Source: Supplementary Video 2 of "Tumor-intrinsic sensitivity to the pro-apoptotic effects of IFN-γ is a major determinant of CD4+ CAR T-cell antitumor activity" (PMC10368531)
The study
The authors treat tumor-bearing mice with anti-CD19 CD4+ CAR T cells (CAR4), film the bone marrow in the living animal, and test how these cells affect tumor cells.

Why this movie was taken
It is the wild-type condition (label: WT CAR4 in WT host), to be compared with mutant CAR T cells. Sublethally irradiated C57BL/6 mice received pro-B tumor cells, then GFP-expressing CAR4 T cells 6 days later; filming was 3 days after that. Tumor cells carry a FRET reporter (CFP and YFP joined by a caspase 3 target peptide) that loses FRET when cleaved. Green: CAR T cells; white: live tumor cells; blue: apoptotic tumor cells. Single panel, two-photon, maximum projection of a 30-40 µm-thick volume, one frame per 60 s, about 1 h 15 min; clock in h:min. Scale bar 30 µm. Circles and event counts are the authors' annotations.

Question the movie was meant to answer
Do tumor cells become apoptotic during filming and, for each one that does, was a CAR T cell touching it beforehand?

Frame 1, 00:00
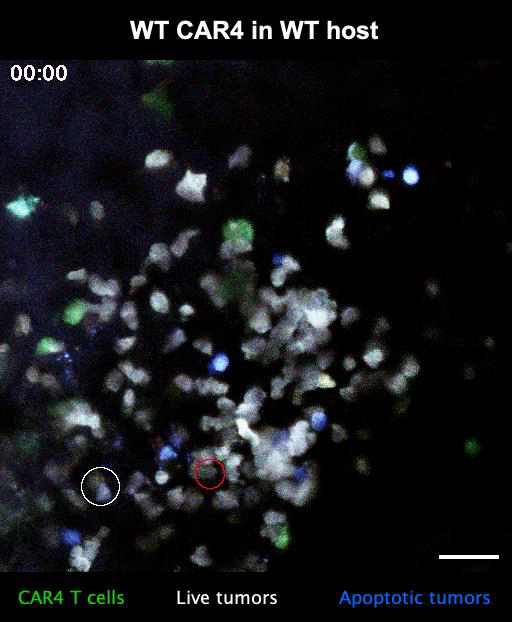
This is a bone marrow tumor in a living mouse, where CD19-bearing pro-B cells meet CD4+ T cells whose CAR binds CD19. Binding can make a CAR T cell release perforin and granzymes or display death ligands, which would kill the cell it touches. It can also make the T cell secrete cytokines such as IFN-γ, which can act on tumor cells it never touches. Either route can end in caspase 3 activation, which cuts the reporter's linker and abolishes FRET, so the signal reports the execution phase of death rather than its trigger. The movie probes whether contact precedes that switch.

Three days after transfer, the tumor is still dense and mostly alive, with FRET intact in most cells. The GFP-expressing CAR T cells are far fewer, perhaps ten, scattered mainly around the main cluster, and several abut live tumor cells. Roughly ten tumor cells or fragments have already lost FRET. One group lies near a CAR T cell, but others, including a rounded cell mid-tumor, have none beside them. Their history is unknown: a T cell may have left, or they may have died spontaneously. Projection through depth can also mimic contact, so cells that convert during filming will be most informative.

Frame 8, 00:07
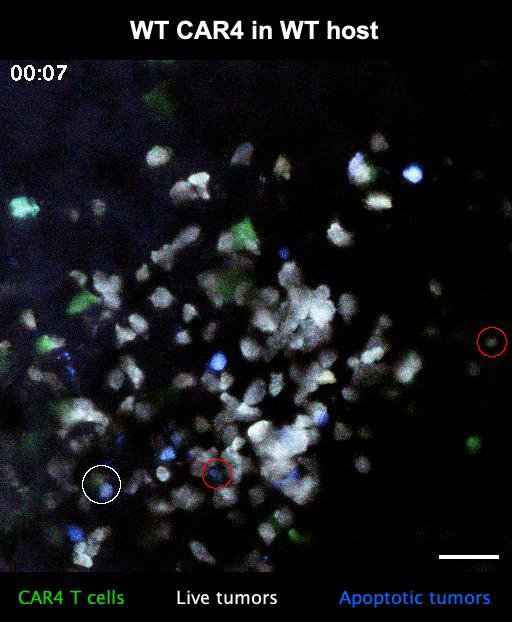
Caspase 3 is switching on in individual tumor cells, and at least one switches with no CAR T cell in sight. The red-circled cell deep in the lower tumor starts grey among live neighbours and loses FRET gradually over these seven minutes, as expected once executioner caspases cleave the linker. No GFP-positive cell touches it, so a diffusible signal such as IFN-γ, spontaneous death or a contact made before filming could be responsible. The white-circled cell, already partly converted, shifts further toward FRET loss beside a faint GFP signal, probably a CAR T cell, making contact killing plausible there. A newly circled, isolated cell at the tumor's far edge is still unconverted.

Meanwhile CAR T cells change shape and shift locally. The one at the tumor's upper edge stays against live tumor cells whose FRET remains intact, so contact alone does not bring death within minutes, though a delayed effect remains possible.

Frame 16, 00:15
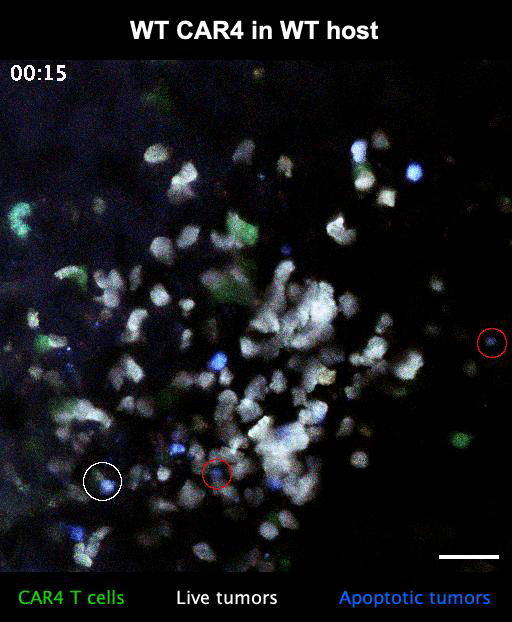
Caspase 3 has now switched on in the isolated cell at the tumor's far edge. It keeps its FRET signal through about 00:11-00:12, then loses it by 00:14-00:15, so the reporter flips within a few minutes. No GFP-positive cell touches it during this interval; the nearest visible CAR T cells, one of them dim, are roughly 40-50 µm away. This is cleaner evidence than the crowded lower-tumor cell for death without contact at the time of caspase activation. IFN-γ remains one candidate, but an earlier hit or spontaneous death would look the same. The two cells circled earlier stay converted, the white-circled one still beside faint GFP.

Elsewhere, CAR T cells engage tumor cells without converting them. The T cell at the upper edge reshapes, and from about 00:12-00:13 one small live tumor cell stands out at its outer end, apparently held there. One on the left moves up against a tumor cell that becomes stretched and curved, FRET intact. Live tumor cells also change shape by themselves: one at the top of the main cluster elongates, probably by crawling.

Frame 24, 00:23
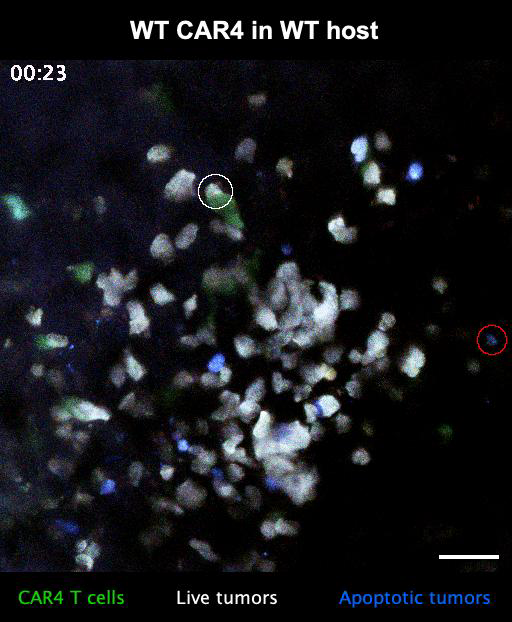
A CAR T cell at the tumor's upper edge is now carrying out the kind of engagement that would precede contact killing, but its partner is still alive. The newly white-circled tumor cell appears to be the small one seen at the T cell's outer end since about 00:12-00:13, so the contact is already about 10 minutes old. It narrows to a tip on the T cell around 00:16-00:17, becomes compact by 00:18-00:19, and then moves outward with the elongating T cell, about 20 µm by 00:23. That suggests CAR-CD19 adhesion holds them, although the tumor cell could be crawling too. FRET is intact at 00:23, so any lethal hit has not yet produced detectable caspase 3 activity, and the outcome is open.

On the left, the stretched tumor cell disappears from beside its CAR T cell, which is left compact. No FRET loss is seen first, so the tumor cell probably detached or moved out of the imaged depth; this is not evidence of killing.

The three previously circled dying cells remain converted, consistent with irreversible linker cleavage. Live tumor cells in the main cluster keep rearranging, and the elongated one at its top shortens, supporting active motility.

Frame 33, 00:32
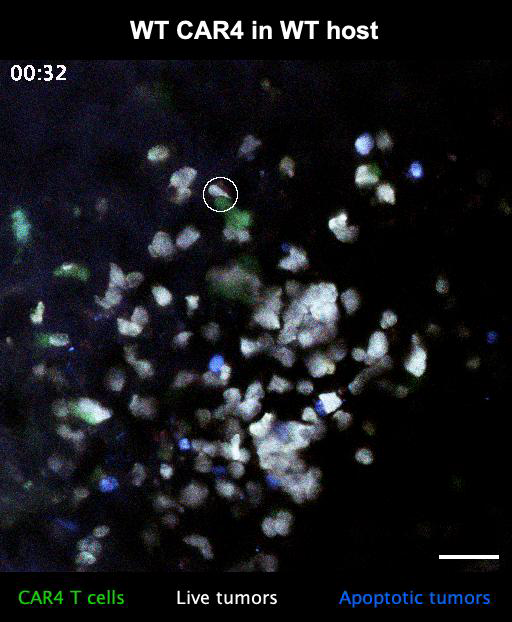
The CAR T cell at the tumor's upper edge holds its circled partner for another nine minutes, about 20 in all, without detectable caspase 3 activation. The pair drifts outward until about 00:28. The T cell then shortens, and by 00:32 the tumor cell is drawn back about 9 µm and pulled into a thin wedge along its flank. With FRET steady throughout, traction across the CAR-CD19 contact is the simpler reading, though early apoptotic shrinkage is possible. The T cell's rear has touched a second live tumor cell since about 00:23-00:25, and from 00:30 most of its GFP-filled body gathers there, leaving a dimmer part on the first target. It is probably dividing its engagement between two targets.

Live tumor cells move independently of T cells: one stretches out of the main cluster by 00:26 and is separate by 00:28-00:29, which strengthens the case for active crawling. I see no clear new FRET loss, and the isolated far-edge cell stays converted. Killing is therefore sparse on this timescale, even where contact is sustained.

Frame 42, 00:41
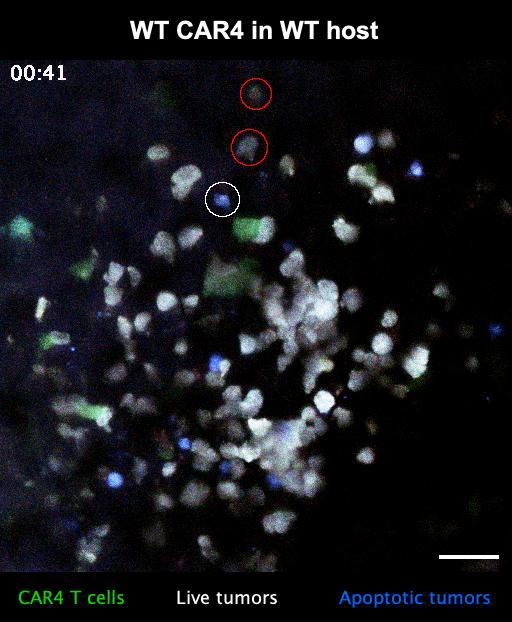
The CAR T cell's long engagement at the tumor's upper edge now ends in caspase 3 activation in its circled partner, the clearest contact-associated death so far. The tumor cell first recoils from a wedge to a compact shape by about 00:35 with FRET still intact, so its narrowing at 00:32 was probably traction. It begins losing FRET at about 00:36 and is clearly converted by 00:37-00:38, roughly 24 minutes after contact became visible. A dim GFP-positive part of the T cell still touches it until about 00:36, then withdraws as FRET falls, leaving a gap of about 10 µm. Such a delay fits a hit delivered during contact: in mouse liver tumors, sustained calcium influx under T-cell attack precedes caspase 3 by about 40 minutes (PMC7681101). The frames cannot separate granzymes from death-receptor signaling, or exclude a diffusible cue.

The T cell stays attached to its second target, which swings around to its side and remains alive, so the same T cell need not kill both partners together.

Farther out, two newly red-circled tumor cells keep their FRET signal without GFP-positive contact, so their fate is open. Deeper in the tumor, a bright live cell rounds up and covers most of an apoptotic remnant beside it.

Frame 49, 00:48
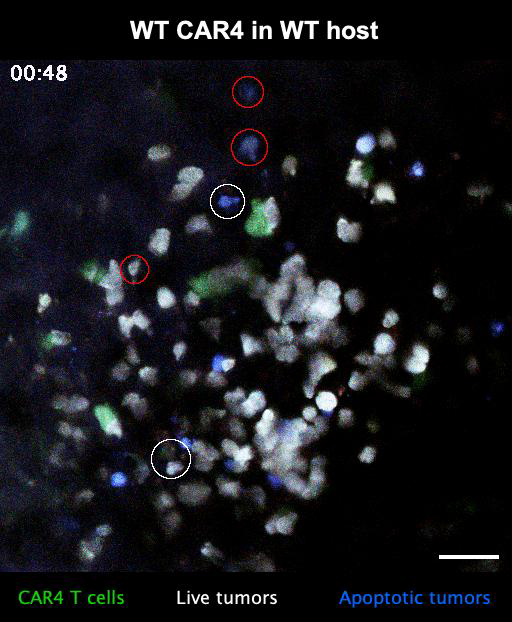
Caspase 3 is now switching on in both outlying red-circled tumor cells, again with no CAR T cell visibly touching them. They lie about 25-30 µm apart, still look unconverted at 00:43 and begin losing FRET together at about 00:44-00:46, the inner one more gradually. For the inner cell, the nearest bright CAR T cell stays about 30 µm away. Such close timing hints at a shared diffusible cue, with IFN-γ a candidate, but two cells are too few to exclude coincidence, and an unlabelled killer or contact before filming remains possible.

The CAR T cell at the upper edge reshapes around its second target, which its rear first reached about 25 minutes ago, and FRET there is intact. That is already as long as the first target survived contact, so the first kill does not predict a second on the same schedule. A dimmer T cell nearby, lying against live tumor cells, extends toward the left and reaches a small live one at about 00:43. The lower-left T cell swings round with a live tumor cell at its tip. Two newly circled cells are still alive: the red-circled one lacks visible T-cell contact, and the white-circled one lies near very faint GFP, so contact is uncertain.

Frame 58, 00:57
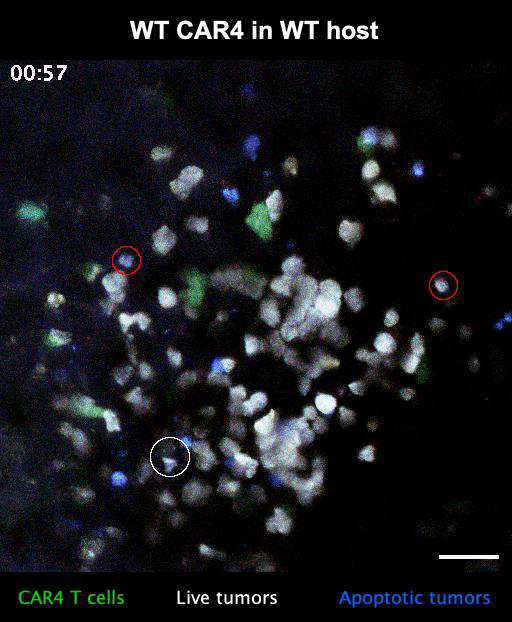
Caspase 3 switches on in another tumor cell without visible T-cell contact. The red-circled cell on the tumor's left side keeps its FRET signal until about 00:52, then loses it gradually over 00:53-00:57. The nearest CAR T cell stays roughly 14-19 µm away, with live tumor cells between, and those remain unconverted. If a cytokine such as IFN-γ is responsible, proximity alone does not set the timing; cells probably differ in exposure or apoptotic threshold. The white-circled lower cell may be starting to convert near very faint GFP, whereas the newly red-circled cell on the opposite side is still alive.

The CAR T cell at the upper edge has now been in contact with its second target for more than 30 minutes without FRET loss, while its first becomes lobed, probably by apoptotic blebbing. The lower-left T cell stretches with a live tumor cell at its tip. Near the top right, a CAR T cell shifts from a live cell to one already apoptotic, so contact can also follow death.

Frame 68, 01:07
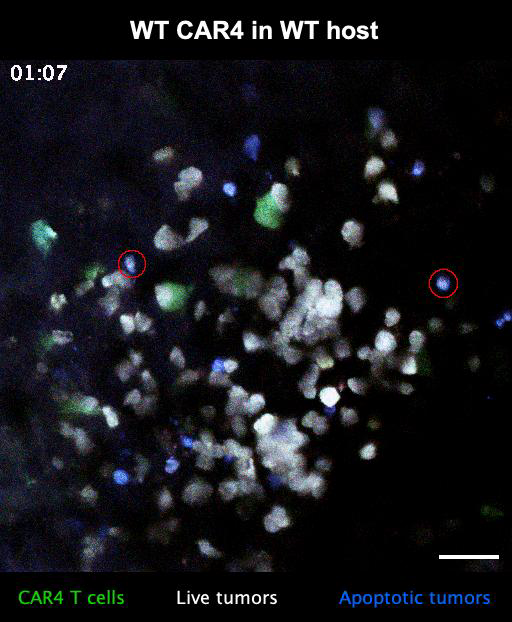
Caspase 3 switches on in two more tumor cells, one on each side of the contact question. The isolated red-circled cell begins losing FRET at about 01:00-01:01 and is still shifting at 01:07, with no GFP-positive contact; the nearest visible CAR T cell, a dim one, is 35-40 µm away. The white-circled lower cell, already shifting at 00:57, converts clearly by about 01:02-01:04 and rounds up beside very faint GFP. That fits contact killing, but the T cell is too faint to prove touching.

A new conjugate forms on the tumor's left side: the dim T cell that has been working its way there reaches a rounded live tumor cell around 00:58-00:59, lets go of the small live cell at its rear, and compacts against the new partner by 01:04. Such spreading suggests CAR-CD19 adhesion, probably with synapse formation, but FRET is intact after about 8 minutes, well short of the earlier delay of about 24 minutes.

The lower-left T cell does the reverse: at about 01:03 it releases the live tumor cell it had touched for some 30 minutes, FRET intact. The upper-edge T cell's second target survives more than 40 minutes of contact. Binding is clearly not sufficient for rapid death.

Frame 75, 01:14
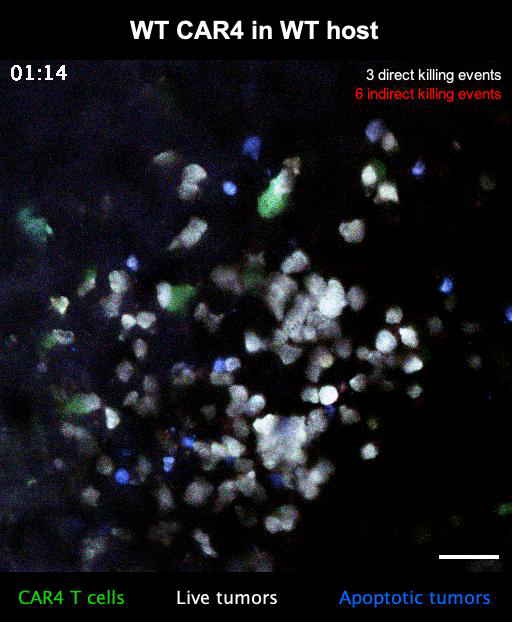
No new caspase 3 switch is clear in these last seven minutes, while CAR T cells keep engaging live tumor cells. The isolated cell converted at about 01:00 keeps losing FRET until about 01:12, so reporter cleavage can take some ten minutes. A tumor cell beside the long-standing mid-tumor apoptotic cell dims and loses its outline from 01:11, with too little FRET change to call death. Near the top right, a CAR T cell leaves the apoptotic cell and crawls roughly 15-20 µm to a live pair by 01:14, so contact with a dying cell does not hold it. The left-side conjugate persists for about 15 minutes with FRET intact, still short of the earlier kill's delay, so its outcome is open. The upper-edge T cell elongates with its second target, still alive after about 50 minutes.

The authors count three direct and six indirect events, matching the switches followed here, although two of the direct calls rest on faint GFP. Most deaths therefore lacked visible contact when caspase 3 activated. This fits a diffusible signal such as IFN-γ, but spontaneous death and contacts before filming remain possible; the mutant comparison and a rate without CAR T cells are needed to separate them.

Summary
CD4+ CAR T cells can trigger tumor-cell death through contact or through secreted signals. In this bone marrow tumor, caspase 3 activation, read as FRET loss, appears in nine followed tumor cells over about 74 minutes, while most tumor cells stay alive. A lower-left cell beside faint GFP and a cell within the lower tumor shift by about 00:07, and an isolated far-edge cell by 00:14-00:15. At the upper edge, a CAR T cell holds a tumor cell from about 00:12-00:13; that cell converts from about 00:36 and the T cell withdraws. Two outlying cells without visible T-cell contact begin converting at 00:44-00:46, one on the left at 00:53-00:57, and an isolated cell from 01:00. A lower cell near faint GFP converts by about 01:02-01:04. Meanwhile CAR T cells reshape, crawl and hold other tumor cells without killing them in view; one lets its live partner go after some 30 minutes. Engagement is common and death sparse.

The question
Tumor cells do become apoptotic during filming: nine circled cells convert. Contact beforehand is clear in one, the upper-edge cell (touched from about 00:12, converting from 00:36). Two others are plausible but rest on faint GFP (00:00-00:15 and 00:57-01:04). Six convert without visible contact, most cleanly the isolated cells (00:15; 00:44 to 00:57; 01:00 to 01:14). This agrees with the authors' count of three direct and six indirect events. The movie answers the question only partly: it shows that contact during filming is not required, but earlier contacts, dim T cells and projection limit each call. It cannot show that CAR T cells or IFN-γ caused the contact-free deaths. In the companion movies, the authors mark three direct and one indirect event with IFN-γ-deficient CAR T cells, and one and nine with perforin-deficient ones. That direction fits IFN-γ, but each is a single field.

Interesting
1. Contact-free deaths fall mostly in isolated or peripheral cells, and two about 26 µm apart convert almost together. Cells within clusters might receive survival signals, or less cytokine. Confidence is low: there are few events, and crowding hides deaths. Test by mapping death against local tumor density in 3D, with an IFN-γ-response reporter.

2. The upper-edge CAR T cell's first target converts after about 24 minutes of contact, yet its second survives about 50. The T cell may have spent its lytic capacity, or the target may have less CD19 or a higher apoptotic threshold. It may also need more hits: in mouse liver tumors, dying cells had accumulated about 99 minutes of T-cell contact (PMC7681101). The difference is fairly clear, the cause unknown. Test with calcium or degranulation reporters and CD19 measurement.

3. Some apoptotic cells persist, including one mid-tumor that is present from 00:00 to 01:14. Phagocytic clearance may be slow, so starting dead-cell counts would include old deaths. I am fairly confident of persistence; the clearance rate is unmeasured. Test by labelling macrophages and timing the disappearance of newly converted cells.

